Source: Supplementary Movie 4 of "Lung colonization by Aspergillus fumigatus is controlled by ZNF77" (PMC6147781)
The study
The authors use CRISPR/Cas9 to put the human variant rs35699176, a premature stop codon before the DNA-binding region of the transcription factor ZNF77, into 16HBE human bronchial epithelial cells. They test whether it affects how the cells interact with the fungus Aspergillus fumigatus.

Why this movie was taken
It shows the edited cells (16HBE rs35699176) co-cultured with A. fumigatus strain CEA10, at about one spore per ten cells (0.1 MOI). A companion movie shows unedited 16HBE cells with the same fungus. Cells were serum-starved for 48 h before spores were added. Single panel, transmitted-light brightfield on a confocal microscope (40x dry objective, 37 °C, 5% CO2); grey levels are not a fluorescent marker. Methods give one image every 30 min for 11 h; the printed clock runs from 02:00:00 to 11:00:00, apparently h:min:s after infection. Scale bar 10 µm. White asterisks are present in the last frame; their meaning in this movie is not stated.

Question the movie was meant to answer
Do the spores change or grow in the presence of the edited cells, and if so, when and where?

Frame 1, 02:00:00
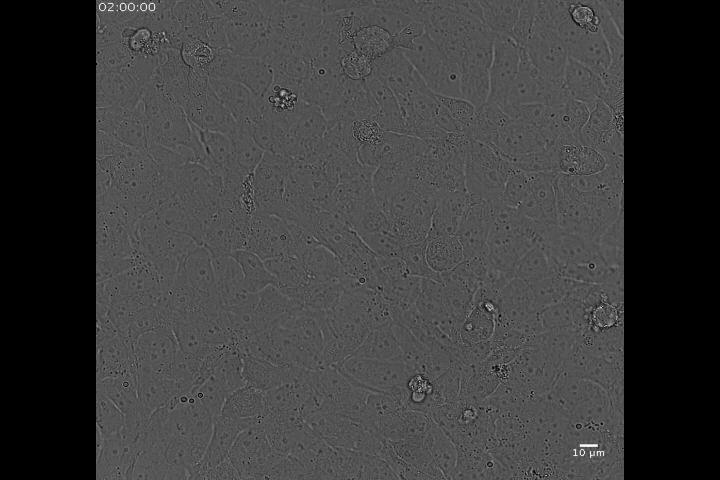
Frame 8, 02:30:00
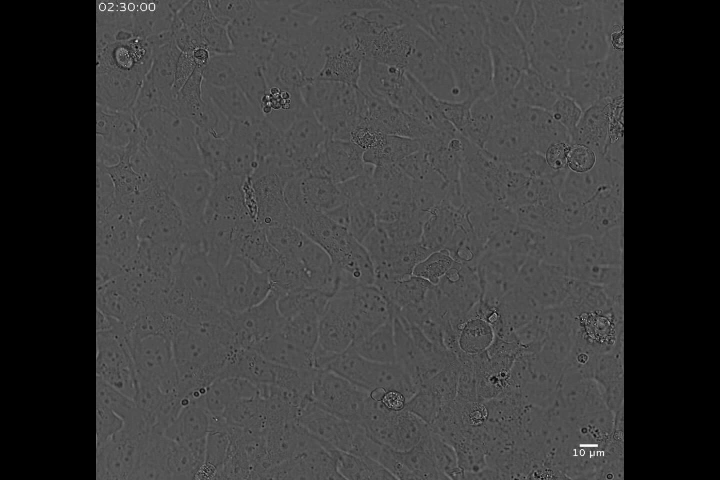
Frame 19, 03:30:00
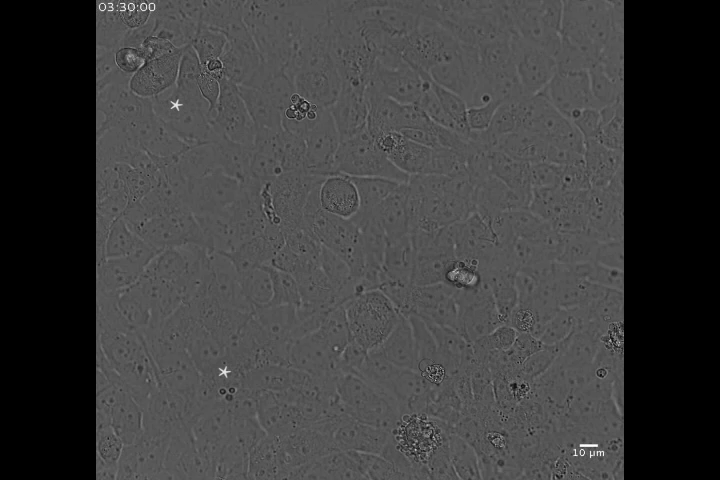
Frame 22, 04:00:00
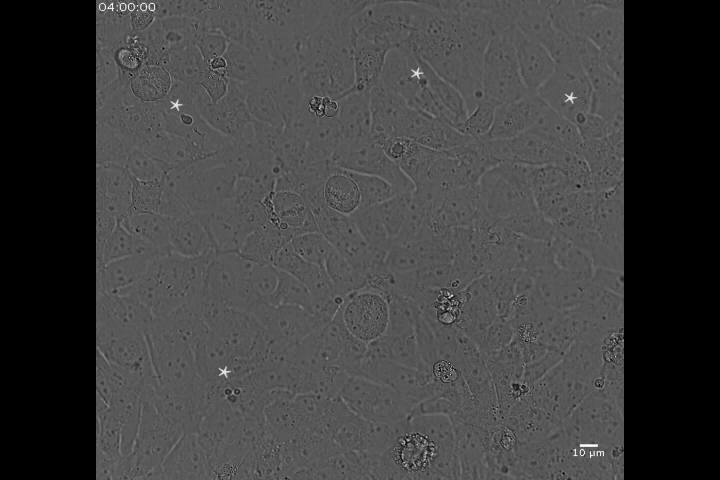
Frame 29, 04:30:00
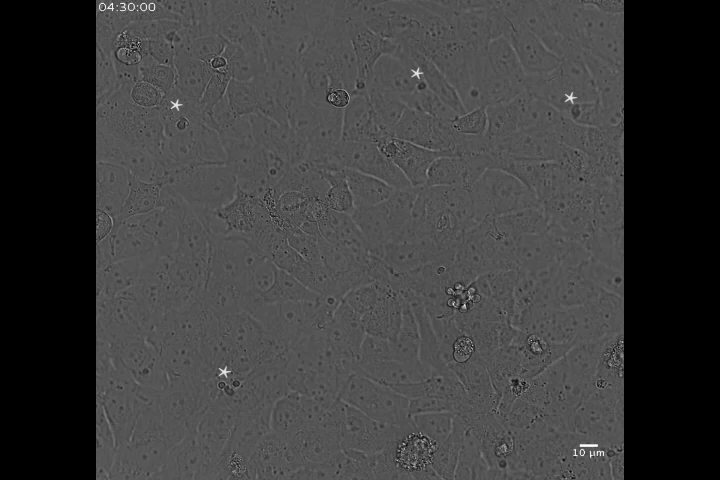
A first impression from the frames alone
A conidium that travels across the sheet, swells, and shows no clear germ tube, while a nearby stationary triplet germinates. If it is the same spore throughout, its position shifts by very roughly 35 µm, mainly between 02:30 and 06:30. The triplet stays nearly fixed after 03:30, so field drift is an unlikely explanation. The spore swells to about 4 µm but stays round to at least 09:30, when neighbours have long hyphae. At 03:30–04:00 it lies at the margin of a cell that is rounding up. A moving spore is probably carried by a cell, on its surface or inside it. In other airway-cell work, uptake can delay or stop conidial outgrowth. The hypothesis is that spores coupled to motile cells are held at the swollen stage, while loose or surface spores polarise. That would link spore location to the asynchrony in this movie. Only one spore is tracked here, and 30 min gaps make its identity probable rather than certain.

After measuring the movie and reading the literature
Wandering fungal spore swells but sprouts no filament
One fungal spore drifts about 45 micrometres over a sheet of human airway cells in nine hours and swells without growing an evident filament while its neighbours do, but a spore on normal cells does the same, and the movie cannot show whether being carried by or held inside a cell is the cause.

What cannot be tested comes first: single-plane brightfield does not show whether this spore is inside, on or under a cell, and the proposed link between mobility and arrest was not supported by the tracks available.

What is seen: one A. fumigatus conidium can be followed through all 19 real time points of the movie. It ends about 45 µm from its start, running left by 25 µm between 04:00 and 06:30, and swells from 3.2 to 4.7 µm. By eye it is still round at 11:00, when neighbours have long hyphae; a hypha touching it at the end belongs to a neighbour. A small stub at 08:00-10:00 leaves a short or aborted tube open; my numerical tube test failed on known germlings and settles nothing. The sheet shifts at 02:30-03:30, carrying the triplet too, but the leftward run is the spore's own.

What is inferred: the first reader proposed that spores coupled to motile cells are held at the swollen stage. Of eight traced conidia or groups, five germinated and three did not, one of these perhaps dead. A nearly static spore (D) never germinated; a mobile one (C) did, as did H and F. Early mobility and germination time correlate at rho 0.22 (p 0.32, n=8); dropping the static spore raises this to 0.61 (p 0.079), dropping the doubtful one lowers it to 0.04. Surrounding texture did not move with the spore, though matches were weak. On unedited cells one round spore travels 52 µm in five hours and another 11 µm, both without an evident tube. The behaviour therefore occurs without the edit; no difference between lines was tested.

Known biology suffices. A. fumigatus germinates asynchronously even without host cells (PMC7825634). Bronchial cells can inhibit attached, extracellular conidia (PMC6200801). In the parental line, internalised conidia germinate later (PMC7468521), the nearest precedent. The source paper reports about half the spores inside cells and about a third germinated at 6 h on edited cells, and attributes burden to early germination of non-internalised spores. It gives averages, not single-spore motion.

I judge asynchronous germination of a cell-associated spore most likely (about 60%), with delay after uptake next (about 25%). What remains new is small: one displaced, round spore in each of two movies. Testing the idea needs many labelled conidia, an outside-only stain and faster imaging in both lines.

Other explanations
1) Internalised and delayed (about 25%). For: about 38% of spores are inside edited cells at 2 h and about 50% at 6 h in a separate assay (Fig. 2h and text); internalised spores in 16HBE germinate later and swell less (PMC7468521). Against: no location stain; the focal spore swells by 1.5 µm in diameter, more than the static arrested D.
2) Attached outside and inhibited by contact (about 10%). For: PMC6200801. Against: untestable here.
3) Late or aborted germination (about 15%, not exclusive): stub at 08:00-10:00; the numerical test cannot decide.
4) Field drift: rejected for the leftward run.
5) Identity swap: under 5%.
6) Dead spore: unlikely, as it swells.
7) Mobility itself holds spores at the swollen stage: not supported; C, H and F move and germinate, D is static and does not.

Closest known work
Nearest: PMC7468521 (opened). Live imaging of A549 and 16HBE; internalised conidia germinate about 1 h later (A549, 12 h: 11.5% inside, 57.8% on the surface). Same: location linked to delay, parental 16HBE line. Differs: location was stained; no spore displacement in the passages read. Left as new: only that a displaced spore can remain round for hours, seen in 1 spore here and 1 in the control movie.
PMC7825634 (opened in part): asynchronous germination without host cells. Same mixed resting, swollen and germinated spores; no host.
PMC6200801 (opened in part): bronchial cells inhibit germination of attached extracellular conidia. Differs: no uptake needed.
PMC9363317 (abstract only); PMC8198894 and PMC6375057 (abstracts only). Six searches showed no paper linking epithelial transport of conidia to germination fate; this is not proof of absence.

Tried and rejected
Field drift as cause of the leftward run: rejected. Surrounding-texture matching: no support for the spore riding its surroundings, weak matches. Dark-stub tube test: failed its positive control and is withdrawn. Mobility against germination time: rho 0.22, p 0.32, n=8; sensitive to dropping D (0.61, p 0.079) or E (0.04). First drift script failed and was replaced. Limits: most coordinates of other conidia were read by eye, germination times to 30 min or worse (G hidden, C uncertain 6-9 h), ungerminated times set to a common ceiling; K and M (round bodies, no evident hypha to 08:30 and 07:30) and conidia entering late were not traced, so the sample is selective.

